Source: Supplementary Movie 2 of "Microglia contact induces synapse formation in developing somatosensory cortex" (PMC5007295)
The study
The authors use two-photon imaging of layer 2/3 pyramidal neurons and microglia in young mice and in cortical slices, and test what microglia do to dendrites and synapses during early postnatal development.

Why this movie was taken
It is part of the work on signalling inside dendrites. A cortical slice from a P5 Iba1-EGFP mouse was cultured, transfected by gene gun with lifeact-mCherry after 1 day, and filmed live at 4 days in vitro, at 32–34 °C. Untreated otherwise. Green is EGFP in microglia. Red is lifeact-mCherry, reporting F-actin in a neuronal dendrite; in these frames it appears as a black-red-yellow-white intensity scale, brighter meaning more signal. One panel, a single XY plane, so things can leave focus. The caption says one image every 1.6 s for 27 min in total; the frame count does not fit this exactly, so the interval per frame is unsure. No clock or scale bar is visible in the frames supplied.

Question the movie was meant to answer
Does the F-actin signal or the outline of the dendrite change over time, and if so where and when relative to the position of the microglia?

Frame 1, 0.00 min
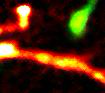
The system is a stretch of young cortical dendrite with a microglial process close by. Lifeact-mCherry binds filamentous actin, so its signal follows the cytoskeleton that shapes dendritic membrane. At this age dendrites carry few mature spines, and in developing neurons generally, new filopodia form when actin polymerises locally and pushes the membrane outward. Microglia, marked by EGFP, constantly extend and retract processes that survey the surrounding tissue, also through actin remodelling. The experiment asks whether the process's position relative to the dendrite is followed by a local change in dendritic F-actin or outline.

At the start, the microglial process ends in a swollen tip on a narrower stalk, pointing toward the shaft but separated from it by a clear gap, so there is no contact in this plane; contact above or below cannot be excluded. The dendrite already holds uneven F-actin: several moderate patches along the shaft, a much denser accumulation at one end, and a bright, knobbed structure nearby, probably a spine-like protrusion on another branch. The shaft facing the tip is fairly smooth, with only a faint, broad shoulder slightly farther along, perhaps a low or out-of-focus protrusion. These pre-existing patches and that shoulder are the baseline for judging any later change.

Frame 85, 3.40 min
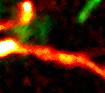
The microglia change which part of the dendrite they survey: the first process withdraws while a second, broader extension reaches the shaft at another place. The blunt tip puts out a short side lobe at 1.2–1.5 min and persists until about 1.7 min, then is lost within roughly half a minute, leaving a thin stalk. The tip moves back much farther than the slight tissue drift, so retraction fits, though the bulb could partly have left the plane. EGFP then appears around the spine-like protrusion as a ragged, dim sheet. A denser strand inside it abuts the shaft over a small actin patch from about 2.75 to 3.25 min. By 3.4 min the strand has let go and the sheet lies nearer the dense accumulation. It is probably a thin, actin-driven lamella, from the same or another microglial cell, and its dimness may also mean it lies partly out of focus.

The dendrite shows no sustained F-actin rise at this first touch: a small bright spot under the strand is already fading by 3.4 min, within ordinary patch flicker. Lifeact also dims along the shaft away from the contact, so slight focus drift or bleaching is likely. No new protrusion forms here.

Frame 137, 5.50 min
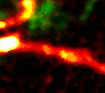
The microglia probe the dendrite in brief, repeated touches. The broad lamella all but disappears by 4.1 min, re-forms beside the spine-like protrusion, and abuts the shaft for a few seconds at a time between 4.7 and 5.2 min, mostly between the dense accumulation and the small patch touched at about 3 min and only briefly at that patch, before pulling back by 5.5 min. That speed fits rapid actin turnover in a thin sheet, although movement through the focal plane could contribute. The first process regains a bright, blunt end at 3.6–4.1 min, then dims again, so its withdrawal was at least partly reversible or a focus effect.

Where the lamella meets the shaft, lifeact looks slightly and broadly higher at 4.8 min, but only a small patch remains at 5.5 min, no gain over earlier flicker. The dendrite's outline varies more beside the dense F-actin accumulation, where a low shoulder, already faintly visible at 3.0 min, becomes more angular by about 4.0 min. Faint lifeact above it at 4.8–5.1 min weakens by 5.5 min. This could be an incipient protrusion, but focus drift, EGFP overlap or blur from the neighbouring branch remains possible, and one sequence cannot show that contact caused it.

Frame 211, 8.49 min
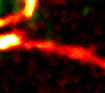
The microglia move from glancing touches to repeated, firmer contact at the same small actin patch, always in bouts rather than as one hold. The lamella first sweeps back down within seconds and overlaps a broad length of shaft at about 5.7–5.9 min. It then resolves into finger-like strands, and one touches the patch at 6.1–6.4 min, meets it broadly at 6.9–7.4 min and returns at 7.6–8.2 min. At 7.8–8.1 min its foot spreads along the dendritic surface and briefly brushes the near edge of the neighbouring patch farther along. A second finger meets the shaft nearer the dense accumulation at 7.2–7.8 min. Nearly all the EGFP is gone by 8.5 min, through fast retraction, a focus shift or both. The fingers are probably actin-driven filopodia, which in other brain tissue support microglial surveillance (PMC12993954).

The contacted shaft looks brighter only while EGFP overlaps it, which can mimic a higher lifeact value on this scale. Once EGFP leaves, the patch is back at its level of 5.2–5.5 min, so no local F-actin gain has been shown yet. No filopodium has formed at the contact. The shoulder beside the dense accumulation is most prominent at 7–8 min, with EGFP alongside, and subsides as the EGFP goes, so overlap may have enhanced it.

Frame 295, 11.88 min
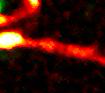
The contact site is quiet at first, then its F-actin starts to gather into a spot. The microglia do not re-form the fingers that touched the shaft, while the first process comes and goes at a distance, clearest at 10.0–10.3 min, and EGFP flickers behind the neighbouring branch. Whether these processes are surveying or crossing the focal plane cannot be separated.

The formerly contacted patch shows no sustained F-actin gain until about 11 min: lifeact brightens at 9.6 min and dims again by 10.8–11.3 min. The patch farther along, only brushed by a microglial foot at about 8 min, also brightens at 9.6 min, so shared focus change or ordinary actin turnover explains that flicker better than a contact response. From about 11.5 min the contacted patch contracts from a smear toward a compact spot while the shaft on either side stays dim. A very low hump marks its edge, but no filopodium has formed. This may be local actin assembly, but it has lasted less than half a minute.

The shoulder beside the dense accumulation stays low and varies little. The head of the spine-like protrusion is carried toward and past the field edge by steady tissue drift, so its apparent shortening does not show retraction or actin loss.

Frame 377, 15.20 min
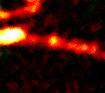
The dendrite now builds F-actin at one spot, and the membrane there starts to bulge. The patch touched by microglial fingers until about 8 min has condensed into a compact focus by 12.0 min, brightens clearly from 14.4 min and is brightest at about 15.2 min; relative to the flanking shaft it rises from roughly twofold at 9–10 min to more than threefold. A faint spike stands over it at 13.2 min and again at 14.1 min, then a pointed nub at 14.6 min and a blunter one at 15.2 min. The patch farther along shows no matching rise, so shared focus change is a poor explanation. The gain is a gradual build-up over about three minutes rather than patch flicker.

In cultured neurons an actin patch precedes nearly nine in ten exploratory dendritic filopodia (PMC4381785), and the same order appears here, so actin polymerisation is probably pushing the membrane into an incipient filopodium. No EGFP overlaps the focus; the first process lingers faintly at a distance, and dim EGFP passes on the far side of the dense accumulation at about 12.2–12.6 min. The condensation would therefore lag visible contact by about three and a half minutes and the clear brightening by about six, although contact out of plane or a spontaneous event remains possible.

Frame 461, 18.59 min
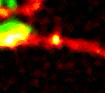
The dendrite sustains its new F-actin focus and starts to extend a thin protrusion from it, while microglia re-engage a different stretch. The focus stays compact on a bright plateau, while the rest of the shaft dims slowly. A faint spike shows at 15.8 min and again at 16.8–17.2 min, nearly vanishing between, and from about 18.0 min a thread is present more continuously. This fits a nascent filopodium that extends and retracts, its thin shaft holding little actin or tilting out of plane. It rises on the side of the shaft from which the microglial fingers had come.

From about 15.4 min the microglia spread over the dense accumulation and remain there. One lobe grows along the shaft toward the focus at 16.9–17.7 min, stops short and withdraws by 18.0 min, so the focus persists without visible renewed contact. At the dense accumulation, overlapping EGFP confuses intermediate intensities; its brightest core merely dips near 17.5 min and recovers. Microglial overlap there brings no clear F-actin rise or filopodium within these minutes.

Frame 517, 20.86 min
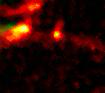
The dendrite now holds a filopodium at the previously contacted site. The thread is continuous from about 18.8 min, strongest at 19.0–19.4 min, still present but dimmer through 20.1 min, and shorter and tilted by 20.5–20.9 min. Actin filaments probably extend from the focus into the protrusion, with polymerisation and retrograde flow setting its length.

The shaft dims progressively from about 19.0 min and has lost roughly two fifths of its signal by 20.5–20.9 min, while the focus loses far less and the filopodium stays visible. The plane has therefore probably slid away from the shaft, and the small dip of the focus at 19.4–20.1 min cannot be read as actin moving out of it into the thread. No EGFP touches the filopodium in this plane, so its maintenance needs no visible contact.

The microglia largely withdraw from the dense accumulation from 19.36 min, leaving a remnant beside it. Lifeact remains strong there without overlap, but by 20.86 min its signal concentrates toward the old shoulder, where a short spike rises. This is possibly a second protrusion, or only the part of the accumulation still in focus.

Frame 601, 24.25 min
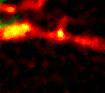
The dendrite maintains its new filopodium while continuing to remodel it. The basal F-actin focus stays bright and compact, but the thread looks like a mere stub at 20.9–21.2 min, exactly when the shaft's lifeact returns abruptly. The earlier shaft dimming was therefore mostly focal, and the sudden shortening may be focal too. The thread is visible again by about 21.5 min, bends at 22.0–22.6 min with a small, transient swelling at its tip, is straighter and near its longest at 23.1–23.7 min, then leans with a dim, curved end at 24.3 min. The focus probably serves as an actin-rich base, with filament turnover in the shaft letting the tip bend and probe. No lasting spine-like head forms, and no EGFP touches the filopodium in this plane, so several minutes of persistence need no visible contact.

The dense accumulation broadens again at the moment the shaft returns, so its apparent concentration toward the shoulder was probably focal. The spike there subsides to a low rim instead of becoming a second filopodium, although microglial EGFP lies alongside on and off. Microglial proximity alone therefore does not predict outgrowth here.

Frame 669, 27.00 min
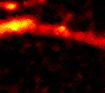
The filopodium weakens and re-tilts without disappearing, and its F-actin base dips only near the end. The thread is still upright with a faint tip at 24.7–25.2 min and weakest at about 25.6 min. It then leans out again with a curved, dim tip at 26.0–27.0 min, weakly linked to its base. The focus stays near its plateau until about 26.2 min, then falls by roughly a sixth, flickering back at 26.8 min before the dim last frame. The shaft on either side does not dim over the same minutes, so bleaching or a general focus shift is unlikely to explain it all. Modest net filament disassembly is likely, with tilt contributing, but so short a dip need not be lasting. No stable spine has formed.

Microglial EGFP leaves the dense accumulation by about 25.5 min. Lifeact there stays well above the shaft, though slowly declining, so that F-actin needs no visible contact.

Overall, F-actin gain and outgrowth followed visible contact at one site by several minutes, a sequence consistent with induction but not proof of it.

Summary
Microglia sample the dendrite with motile processes, while the dendrite reshapes its membrane where F-actin gathers. At the start, a blunt microglial process stood clear of a shaft that already held several actin patches. A thin lamella then appeared, and a denser strand within it touched one small patch at 2.75–3.25 min. After fleeting touches at 4.7–5.2 min, the lamella and finger-like extensions returned to that patch in bouts from 5.7 to about 8.2 min, before EGFP left by 8.5 min.

The patch showed no gain beyond EGFP overlap at first. It began to condense at about 11.5 min, was a compact focus by 12.0 min and brightened clearly at 14.4–15.2 min, as the membrane bulged. A faint spike flickered from 13.2 min, a thread was more continuous from about 18.0 min, and it was longest at 23–24 min, bending and changing length. Actin polymerisation probably drove it. By 27.0 min the filopodium was faint and tilted, its focus had dipped modestly, and no lasting spine head had formed. The dense accumulation nearby kept strong, slowly declining F-actin whether or not microglia overlapped it.

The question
Yes, both change: F-actin concentrates and the outline protrudes at a patch microglia visibly touched in bouts between 2.75 and 8.2 min. The 5.50 min frame shows the modest patch between touches, 15.20 min the bright focus and bulge, 20.86 min the filopodium and 27.00 min its weakened state. The patch farther along, only brushed for about 15 s near 8 min, dimmed with the rest of the shaft, so the gain is local. Condensation came about three and a half minutes after visible contact ended, the first spike about five and the clear brightening about six, and growth occurred without EGFP in this plane.

The movie answers partly: the change and its place are clear, but its timing relative to contact is limited by one plane, focus shifts and EGFP overlap. One event cannot establish cause. In hippocampal slices, 13 of 31 mature spines contacted by microglia put out filopodia, against 7% of uncontacted spines (PMC5964317), which makes induction plausible but concerns spine heads more than shafts.

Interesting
1. The actin focus formed before the filopodium and stayed bright beneath it. Actin patches precede most exploratory dendritic filopodia in cultured neurons (PMC4381785), so the focus could be a nucleation site. Confidence is moderate for the order. Whether the focus supplies the thread is unknown, because its small dip at 19.4–20.1 min fell within a focus shift that dimmed the whole shaft. Photoactivatable actin with fast z-stacks, and acute Arp2/3 or formin inhibition, would test it.

2. Microglia lay over or beside the dense accumulation, on and off, from about 15.4 min until about 25 min, yet no filopodium became established there. Shaft sites may differ in their competence to respond, or contact type may matter more than duration. Confidence is low, since overlap in one plane is not proof of touch. Membrane-labelled volumetric imaging, with calcium imaging at many contacts, could separate these.

3. The response was slow. In the paper's other movie, of a P9 dendrite sampled once a minute in three dimensions, a protrusion is already visible in the volume after a microglial process leaves the shaft; here the first spike took about five minutes. Age, preparation, repeated touches or a chance coincidence could explain the difference. Confidence is low with one event each. Many contacts, compared with spontaneous filopodia at uncontacted sites and after microglial depletion, would give a distribution of delays.

